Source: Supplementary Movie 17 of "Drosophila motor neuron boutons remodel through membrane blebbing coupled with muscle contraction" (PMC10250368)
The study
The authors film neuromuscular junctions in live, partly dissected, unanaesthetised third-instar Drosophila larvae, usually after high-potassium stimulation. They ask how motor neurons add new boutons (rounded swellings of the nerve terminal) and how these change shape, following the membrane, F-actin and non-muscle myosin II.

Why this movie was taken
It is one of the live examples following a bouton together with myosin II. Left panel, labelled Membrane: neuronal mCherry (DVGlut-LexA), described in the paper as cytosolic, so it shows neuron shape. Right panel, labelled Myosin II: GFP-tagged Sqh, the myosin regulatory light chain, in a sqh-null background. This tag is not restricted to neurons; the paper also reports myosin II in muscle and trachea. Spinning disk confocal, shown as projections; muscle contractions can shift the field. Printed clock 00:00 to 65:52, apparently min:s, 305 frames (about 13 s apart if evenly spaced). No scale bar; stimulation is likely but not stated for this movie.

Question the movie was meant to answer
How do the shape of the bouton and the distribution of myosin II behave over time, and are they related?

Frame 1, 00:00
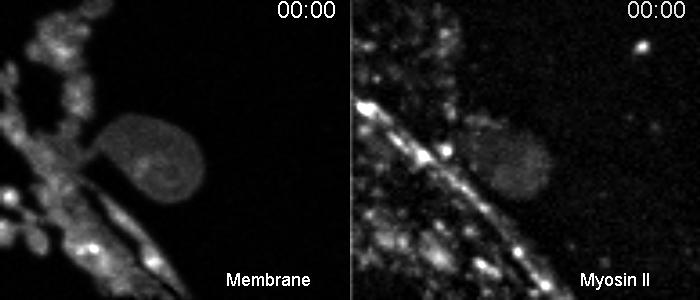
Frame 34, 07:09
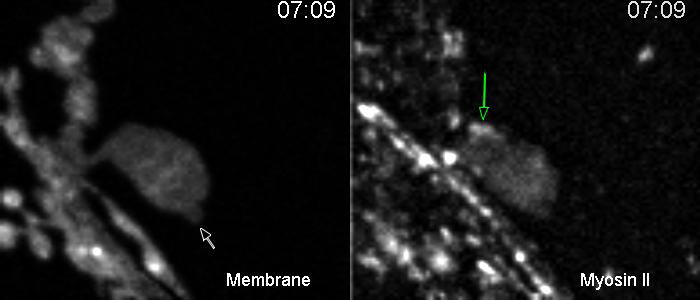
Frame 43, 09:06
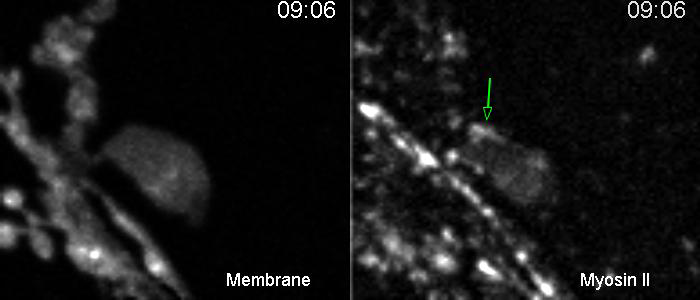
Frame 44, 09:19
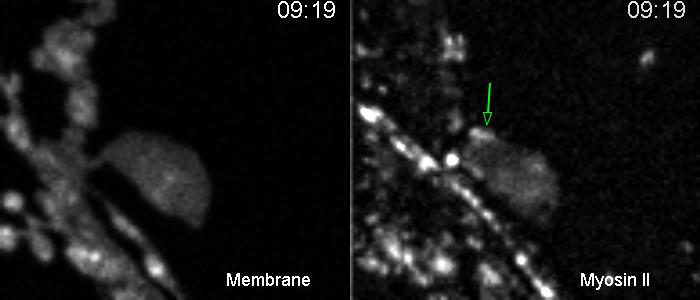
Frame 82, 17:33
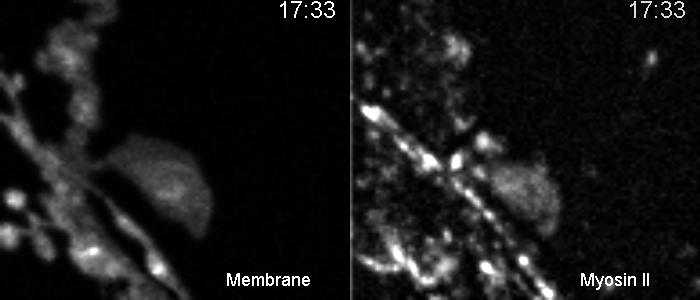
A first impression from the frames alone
Diffuse myosin II sorts into two bright, opposed cortical rods over an hour. Seen: Sqh-GFP begins as interior haze with faint shoulder patches and a neck spot, and ends as two intense compact rods, one at the neck junction and one at the far end, with little along the long sides. The bouton goes from round to wedge-shaped meanwhile. Inference: this is a stable bipolar arrangement rather than a uniform contractile cortex, so tension may be concentrated at two sites. Its slow build-up and persistence differ from a brief myosin pulse. Why two poles are chosen is not explained by the background; adhesion sites, curvature or actin self-organisation are possibilities.

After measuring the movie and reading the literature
Myosin gathers at both ends of shrinking bouton
In one nerve-terminal swelling filmed for about an hour, myosin II builds up into two bright bars at the neck end and far end while the outline shrinks and flattens, as the authors' own figure already shows.

What could not be tested comes first. Whether the myosin is neuronal, whether the bars are bars in three dimensions, and whether they pull cannot be settled from one flattened movie of a tag present in every tissue. The evidence is one bouton; 0 of 2 other myosin movies opened repeat it, though those show younger boutons for shorter times.

In this bouton the observation holds. A smooth ovoid on a thin stalk becomes a narrow wedge, losing 46% of projected area. Myosin begins as weak haze with a faint shoulder patch and a bright neck spot, and ends as two compact bars at the neck end and far face. Far-end signal climbs from 31 to the display ceiling while the upper long side stays below 70. A reference region dims by half, so bleaching cannot make the bars.

'Sorts' is less sound. Haze doubles in the first half hour, and myosin summed over the bouton doubles while the cytosolic marker stays level. Myosin is first gained. Haze later falls, partly in step with reference dimming, then recovers, so a draw on the diffuse pool is possible but secondary.

The neck bar has a traceable history. Its two foci close from 34 to 18 pixels between frames 85 and 157, while the bouton grows slightly longer in that direction, and later form one bar. Foreshortening of the whole bouton does not explain this. At the far end the same test is mixed: two peaks move apart, approach and blur together, but the bar's overall length falls 23%, the same as the bouton's own extent (24%). Merging is therefore claimed for one rod of two. The far bar strengthens after shrinkage has begun, so it did not start it. Position persists, but the bars keep compacting and turning, so 'stable' fits position only.

Actin in two remodelling boutons gathers near the neck or base without an opposed pair.

The paper already has the main result. Fig. 4e shows this bouton, with both bars in the final still labelled 1 and 2. Fig. 4g,h and Supplementary Fig. 16b,c plot these sites, and the text describes two accumulations leading to shrinkage. Fixed boutons in Supplementary Figs 14-15 show one-sided caps and puncta. Merging of myosin foci is known from isolated yeast rings. What remains is a small addition, the approach of the two neck foci. Neuron-only Sqh with z-stacks would decide origin and shape.

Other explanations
1. Sorting of a pre-existing diffuse pool (the first reader's title), about 10% as main cause. For: haze falls 79 to 45 from frame 133 to 260 while the far rod brightens. Against: haze and total Sqh double first; much of the later fall is matched by reference dimming (31 to 21); haze recovers afterwards.
2. An even shell or ring seen edge-on, or tilt of a flattened bouton, about 13%. For: no z-data; the bouton swings upward after frame 265; mCherry mean stays high while the outline shrinks; far rod length scales with bouton extent. Against: foci appear separately and at different times; neck foci approach while the bouton lengthens in that direction.
3. Myosin in neighbouring muscle, trachea or glia against the bouton ends, about 14%. For: ubiquitous tag; neck rod partly overhangs the outline at frames 265-305. Against: the neck spot moves +31 px in x over frames 1-157 while a nerve spot moves +11.
4. Bleaching, contrast or focus artefact, about 3%. Bleaching runs the opposite way; both ends persist either side of the focus gap.
Ageing or damage of the preparation driving aggregation is compatible with the main explanation and cannot be excluded.

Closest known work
PMC10250368 (source, opened): same bouton, same two accumulations shown, labelled and plotted. What is left is only the approach of the two neck foci and the order of events.
PMC9618044 (passages opened): in isolated fission-yeast rings without turnover, neighbouring myosin aggregates move together and merge over 60 min. Same kind of coalescence; differs in system, and here total Sqh rises.
PMC2853426 (passages opened): myosin II is pre- and postsynaptic at the fly neuromuscular junction, studied for vesicle mobility; no live cortical clusters in what was read.
PMC9037949 and PMC4714978 (abstracts only): myosin clusters at bleb sites; arcs fusing into contractile bundles.

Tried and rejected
My first claim that both rods form by convergence beyond bouton shrinkage: the added test kept it for the neck and did not support it at the far end. Nearest-neighbour tracking of far foci: swaps before frame 238, so profiles were used instead. Fraction of Sqh in the brightest 250 px: flat at 0.13-0.14 to about 33 min, 0.21 at the end, limited by clipping. Neck peak intensity: near the ceiling from frame 1. Panel registration by cross-correlation: inconsistent, so a fixed offset was used. Bleach-corrected mCherry volume: the reference terminal dims 47.9 to 20.0, perhaps through focus, so volume loss is not claimed. Searches for opposed myosin clusters in boutons or cell fragments: no direct match.

